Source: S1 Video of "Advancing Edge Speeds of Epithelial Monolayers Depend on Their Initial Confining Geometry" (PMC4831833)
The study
The authors grow sheets of epithelial cells to confluence inside circle, square or cross-shaped openings in a silicone (PDMS) stencil on collagen-coated plastic dishes. They peel the stencil off, film the sheets, and measure cell motion by particle image velocimetry and by tracking single cells. They use MCF7 (human breast cancer) and MDCK (control epithelial) cells.

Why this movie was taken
It illustrates the single-cell tracking method on MCF7 cells. It is phase contrast (10X objective), with no fluorescent marker. Custom MATLAB software finds the centroid of a chosen cell from image intensity, then uses it to set the search region in the next image. Red outlines mark tracked cells and red crosses their centroids; cyan text is a title and copyright label. Single panel; images 10 min apart; scale bar 100 µm. No clock is printed, some file frames are repeats, and the stencil shape and time since its removal are not stated for this clip.

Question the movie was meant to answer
Can individual cells in the sheet be followed automatically over time, and how does each tracked cell move?

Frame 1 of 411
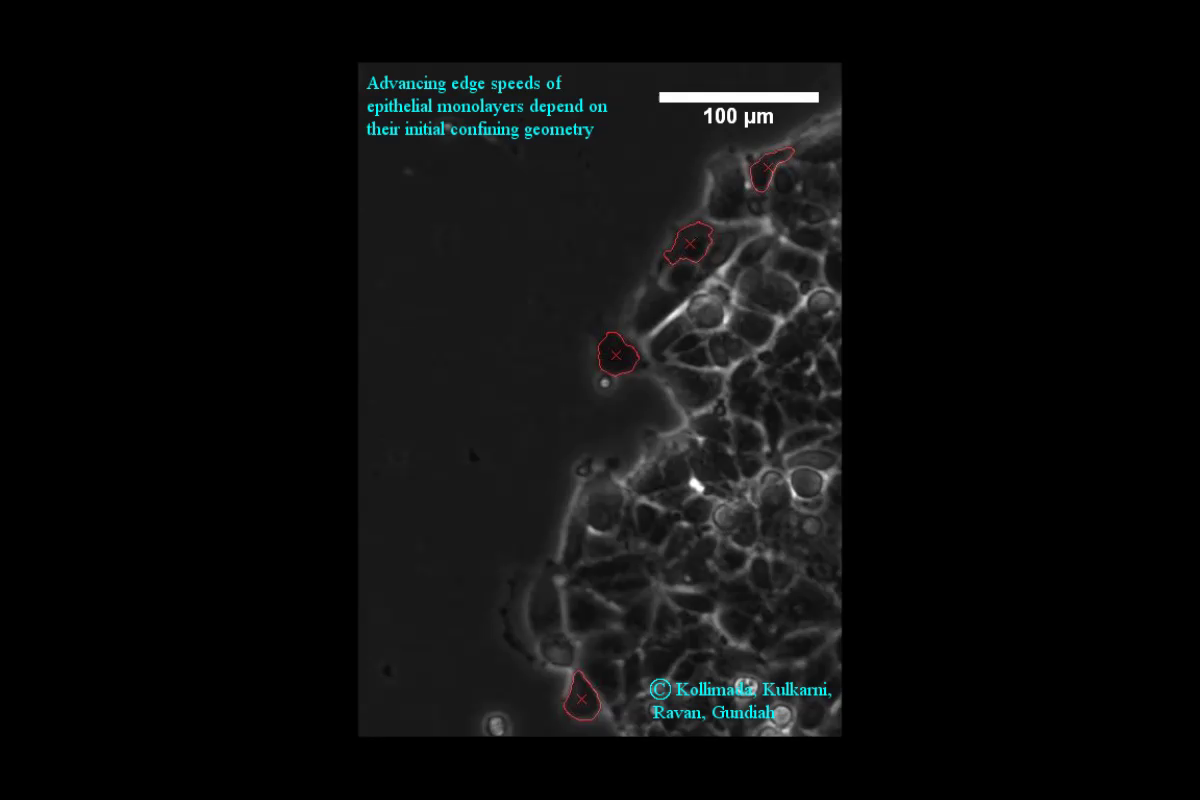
This is a sheet of MCF7 breast cancer cells meeting open, collagen-coated plastic. MCF7 cells keep E-cadherin junctions, so they normally move as a connected layer: border cells extend actin-driven lamellipodia, grip collagen through integrins and pull on their neighbours, while cells behind crawl, push and divide. Removing the stencil gives the border cells free space on one side, and the experiment asks how each cell then moves and whether software can follow it.

The sheet is confluent behind its margin, where cells pack into polygons whose thick, sloping borders look bright in phase contrast. Several round, refractile cells sit among them; they could be mitotic, or loosely attached or dying, and one frame cannot separate these. The margin is already uneven. Flatter, more spread cells bulge outward, flanking a bay roughly 50 µm deep, so either some stretches have advanced further than others or the border was ragged on release. A bright, straight border behind the upper front cells may be a junction under tension, but no actin marker tests that.

The four tracked cells all lie at or near the margin. The one beside the bay projects furthest from its neighbours and seems only narrowly connected to them. Because outlines follow intensity, they may capture the dark cell body and miss thin lamellipodia.

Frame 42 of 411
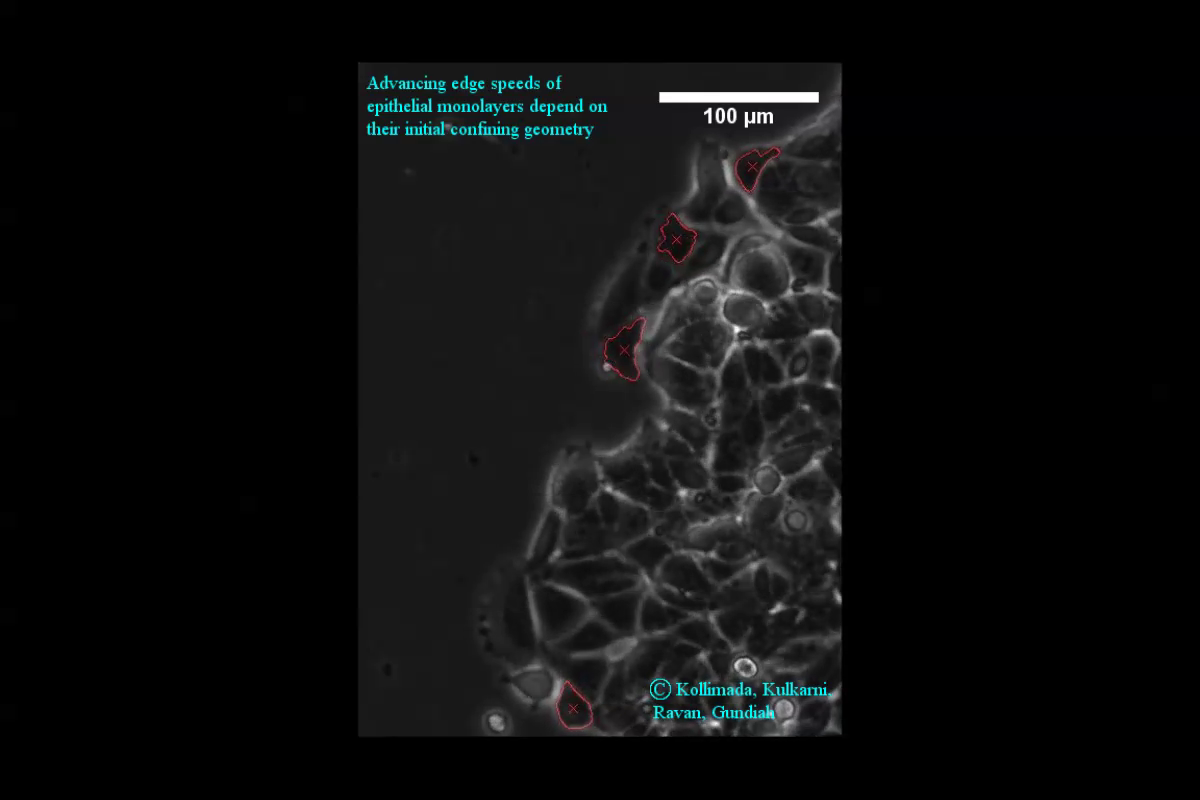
The sheet is spreading onto the free collagen, but its cells do not move in step. Three tracked cells shifted roughly 8–10 µm, mainly outward. The bay-side cell instead ended about 6 µm back toward its neighbours, stretching parallel to the border as the cells behind closed in. It was probably pulled by shared junctions and squeezed from behind, though its changing outline also shifts the centroid.

The thin front between the two middle tracked cells advanced about 20 µm, more than their bodies, consistent with lamellipodia leading while intensity-based outlines miss them. Behind the margin, a round cell was carried outward about 25 µm, so motion extends into the sheet. It stayed round for the whole interval, nearly 3 h if each new image is 10 min later, which makes ordinary mitosis less likely.

The straight border I suggested might be under tension swelled into a teardrop, then became a curved boundary; a thick or squeezed cell edge now fits better than a lasting taut cable. The sphere tucked behind it abruptly gave way, near mid-interval, to a brighter body about 14 µm across above a dim partner, so it may have divided along the viewing axis.

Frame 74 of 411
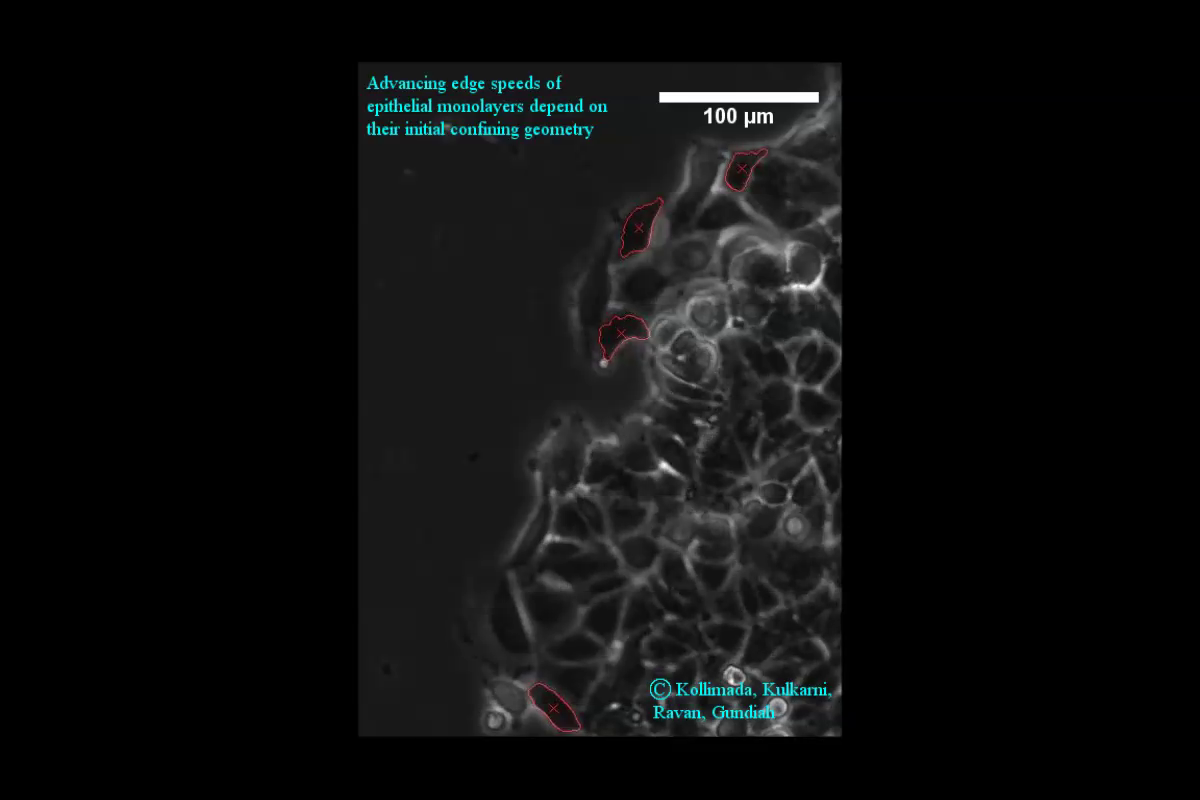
The front cells keep advancing onto collagen at unequal rates. The upper-middle tracked cell travelled about 24 µm outward, steadily, then elongated parallel to the margin. The thin front just beyond it gained only about 13 µm, so its body is catching up with the lamellipodium that led earlier. The bottom tracked cell moved about 12 µm and the top one about 6 µm.

The bay-side cell's centroid shifted about 11 µm away from the bay, but its outline twice spilled into empty bay before settling on a concave edge. A particle at its tip barely moved, so part of this track, and perhaps the retreat I reported before, is segmentation error rather than migration.

Behind the bay, a rounded cell became two adjacent bodies that flattened, probably division and respreading. Nearby cells later rose into overlapping domes with bright rims. Crowding or contraction could thicken the layer there, though rounding for mitosis or loss of adhesion remains possible.

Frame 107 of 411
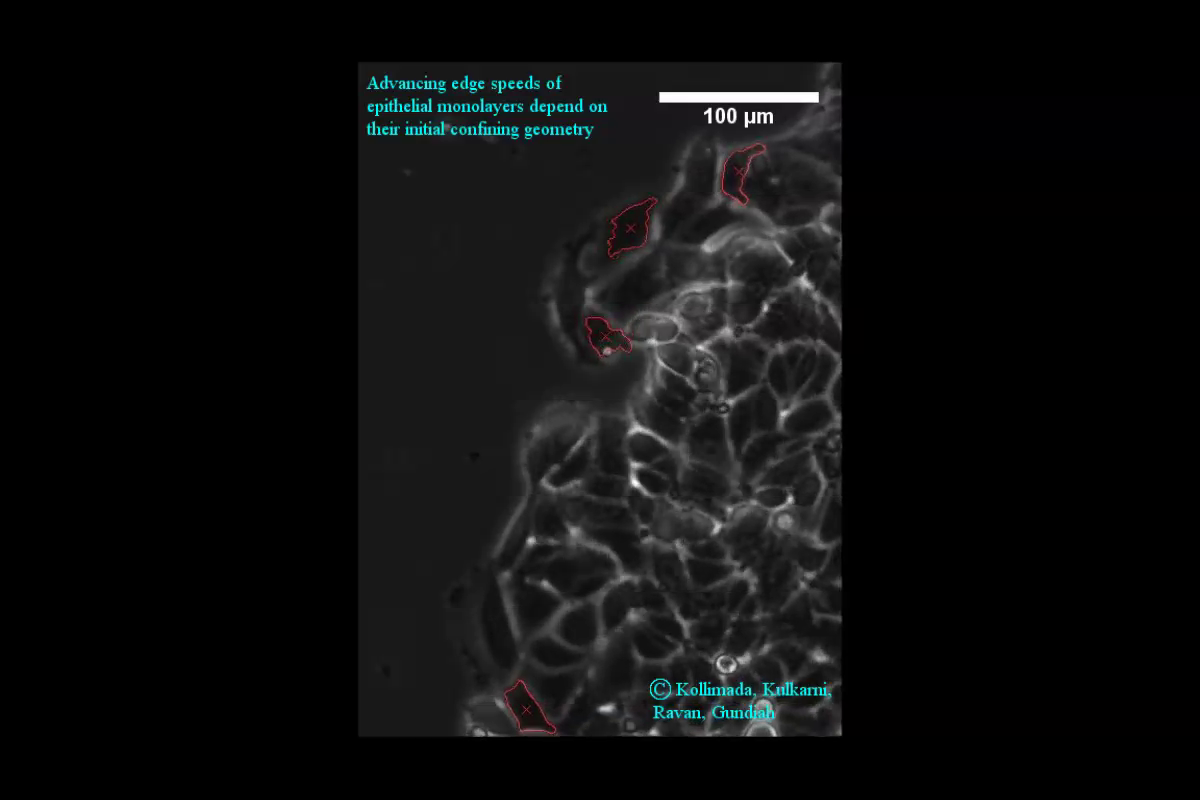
The sheet keeps spreading, and the thick region behind the bay is flattening. The domed cells I described earlier lose height and their bright rims fade, leaving broader, sharply bounded polygons. Outward movement at the front probably gives these crowded cells room to spread, which favours crowding over widespread detachment. One cell beside the bay rounds up early and stays spherical for about 1.7 h. Late in the interval a furrow crosses it and two touching bodies appear, then form a joined outline about 30 µm long, so this is a division. Its granular neighbour shrinks, so death or extrusion is possible there.

Speed has shifted between cells: the bottom tracked cell moves about 17 µm outward, the bay-side cell 10, the upper-middle 5 and the top only 2. The bay-side cell's outline spilled once more and recovered, but now encloses the tip particle, with thin lamella beyond, so real spreading contributes. The bay narrows mainly because its lips advance; its inner end hardly moves.

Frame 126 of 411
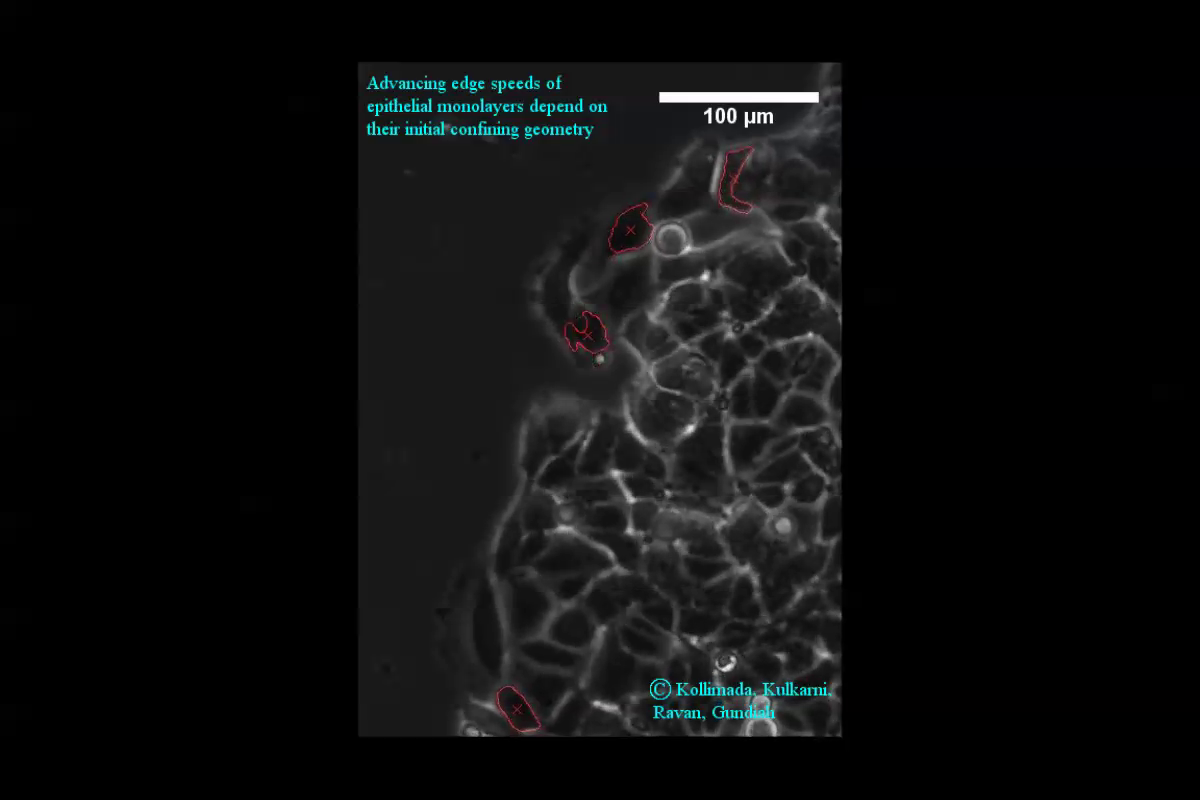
A front cell has just rounded up beside the upper-middle tracked cell, becoming a smooth, bright-rimmed sphere about 20 µm across late in the interval. This is probably mitotic rounding, in which actomyosin stiffens the cortex and adhesions partly release, but detachment can look the same until it divides or leaves. The bright curved edge next to it disappeared as it rounded, so that edge was probably part of this cell or its overlap with a neighbour.

Behind the bay, the crowded cells keep flattening into polygons. The pair formed by the division beside the bay loses its bright rim and settles as one darker and one paler cell, so both daughters are readhering. Their granular neighbour persists within a broader cell outline, which weakens my extrusion idea; a vacuole or an engulfed cell is possible.

The bay-side cell moved about 12 µm outward, mostly in the later part; its changing outline inflates this, but the tip particle also moved about 7 µm. The top and bottom cells each shifted about 6 µm, while the upper-middle cell stalled.

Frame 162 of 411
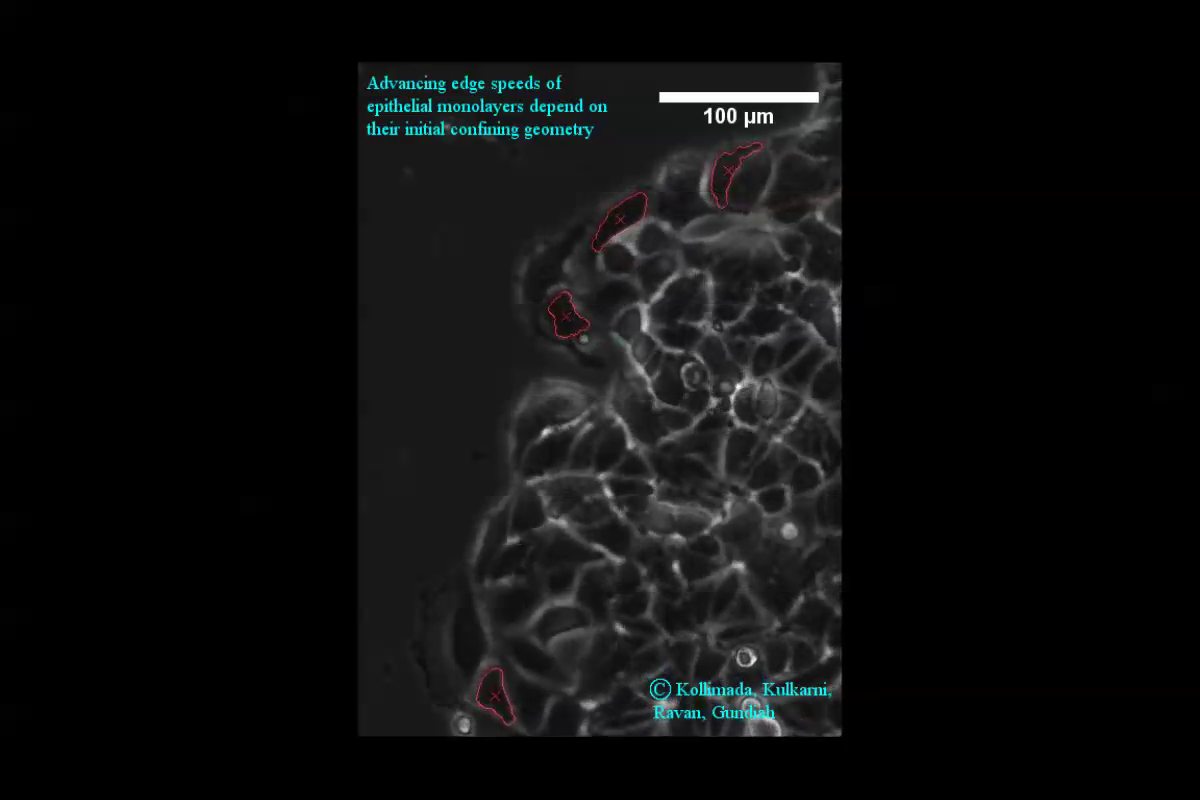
The rounded front cell beside the upper-middle tracked cell has divided, settling my earlier doubt: it stayed spherical, split into two touching round bodies midway, and both then flattened into polygons within the sheet. Its daughters evidently regained adhesion instead of detaching. The upper-middle cell stalled until the split, then moved most of its roughly 10 µm outward, elongating along the margin. The respreading daughters may have pushed it, but the timing alone cannot show that.

The bay-side cell advanced about 18 µm. Its tip particle moved about 16 µm the same way, so this is real migration. The bottom cell moved about 16 µm and the top one 6.

Behind the bay, another cell rounded and brightened, then became a small bright body next to a new oval one; unequal division, or death beside a second mitotic cell, are both possible. The granular body is now a sharp ring inside a larger cell. Cell-in-cell structures are known in MCF7, but a vacuole remains possible.

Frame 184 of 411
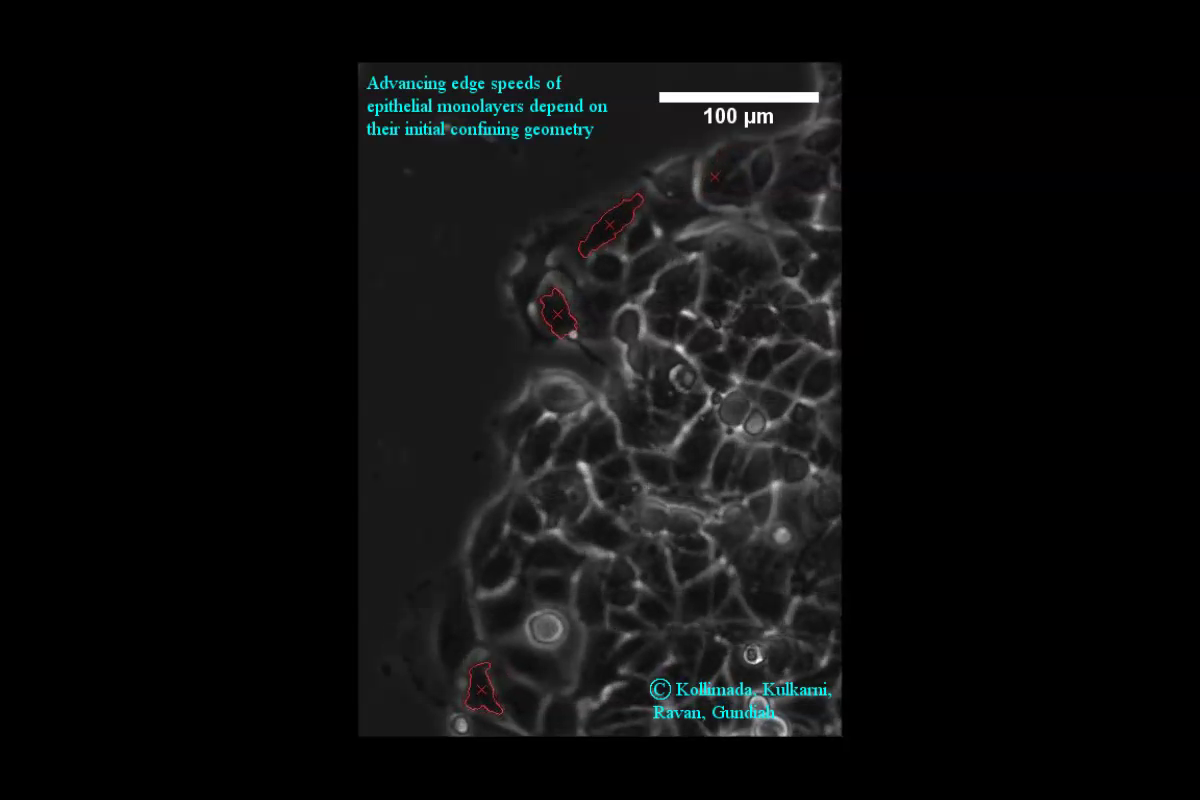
The sheet keeps advancing while cells continue to round up within it. In the lobe beside the bottom tracked cell, a spread cell abruptly becomes a bright-rimmed sphere about 22 µm across. It stays round and embedded without splitting, so it is probably in mitosis, rounded by cortical actomyosin.

Behind the bay, the small bright body I noted before fades. Its oval neighbour narrows at mid-interval and gives way to a compact, bright body pressed against a larger round cell. This shrinkage makes death more plausible, but unequal division or a cell tilting on its side could look similar. The ring inside the larger cell persists, so it is stable whether vacuole or engulfed cell.

The bottom cell moves about 9 µm outward and the upper-middle one 7, lengthening along the margin. The bay-side cell moves 6, matched by its tip particle. The top cell's outline disappears partway through, so its apparent 10 µm shift is not reliable evidence of migration.

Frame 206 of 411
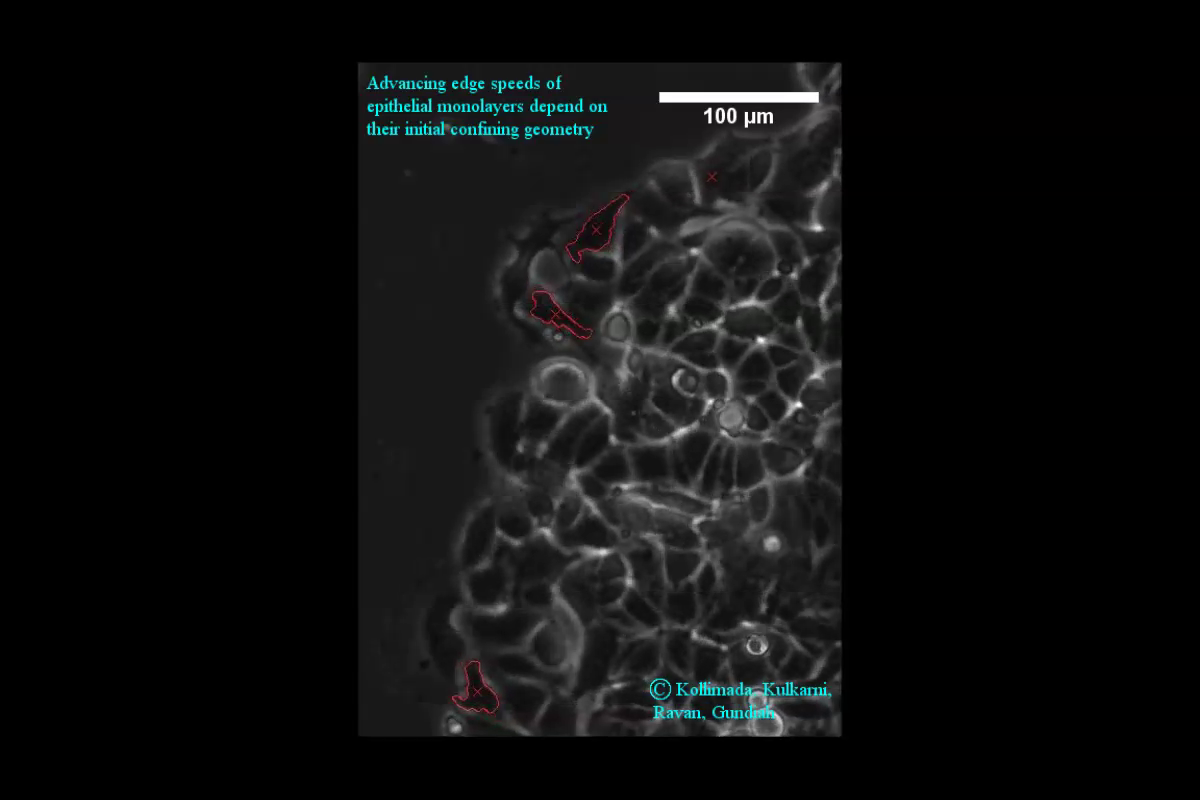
The sheet keeps advancing, and the two lips of the bay are drawing together. A domed cell on the lower lip swells into a bright-rimmed mound, probably by partial rounding or by crowding, and narrows the gap. The bay-side cell's tip particle moves about 10 µm outward, but its centroid moves only 2, because its outline shrinks and then stretches back along the bay; here the tracker probably underestimates migration. The upper-middle cell advances 9 µm and the bottom one 3. The top cross still lacks an outline.

The sphere beside the bottom cell shrinks early, then dims into a flat oval within the sheet. I see no furrow or clear second daughter, so my mitosis reading is weaker, though a division along the viewing axis could be missed.

In the pair behind the bay, the compact body flattens into a dark polygon, which argues against the death I favoured and fits a respreading daughter. Its larger partner abruptly brightens and contracts while staying round, so its fate is open.

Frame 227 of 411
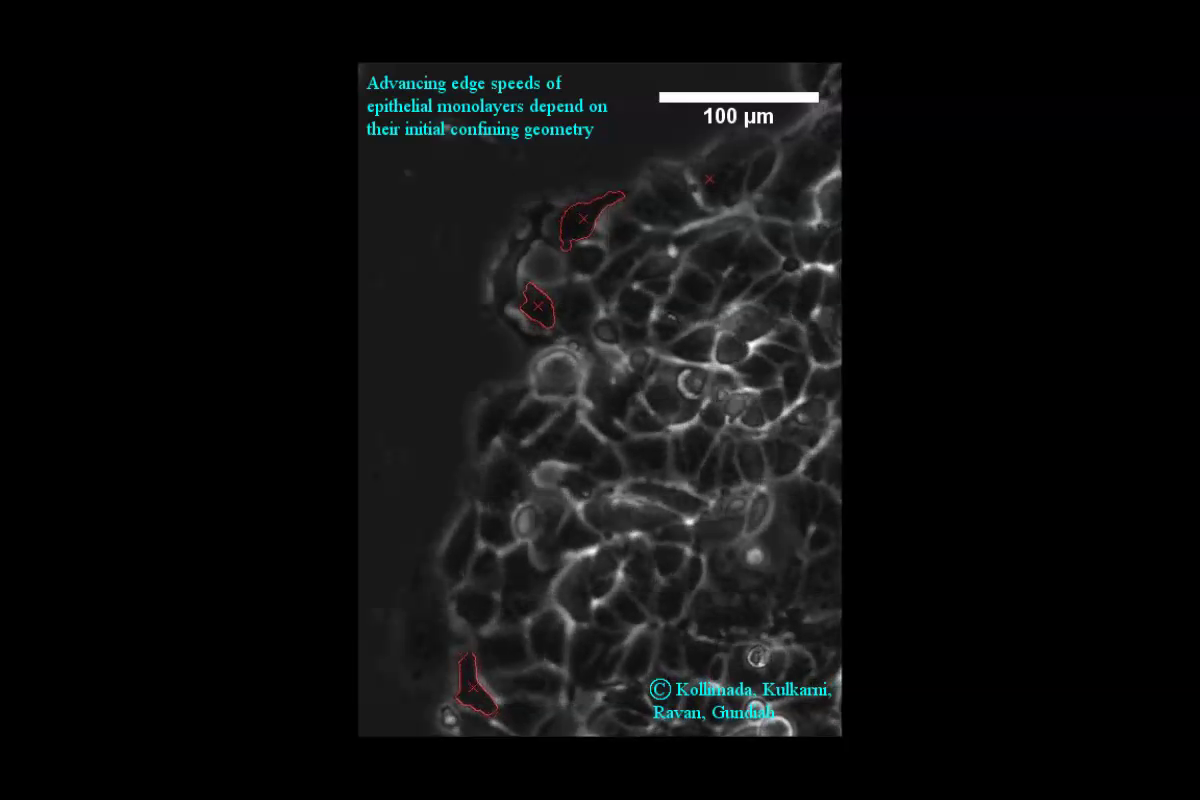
The sheet keeps advancing while its thick, rounded regions rearrange. In the upper interior, a large dome collapses within a few frames and gives way to flatter polygons, probably as outward flow relieves crowding, although the front has not moved abruptly. The round cell at the bay's inner end also loses its bright rim late.

In the lower lobe, a flat cell rounds into a bright-rimmed oval about 24 µm long and stays that way. Mitotic entry is likely, but no split is visible. Beside it, a smooth bright patch opens between neighbouring cells; it could be a raised cell edge, or a small gap in the sheet filled by phase-contrast halo.

The bright cell behind the bay dims and becomes irregular, with small vesicles beside it; respreading or death both fit.

The upper-middle cell advances steadily by about 11 µm and the bottom one by 3. The bay-side centroid moves 12 µm, partly because its outline drops the tail. Its tip particle instead drifts to the domed lower lip as the gap nearly closes, so it no longer validates this track.

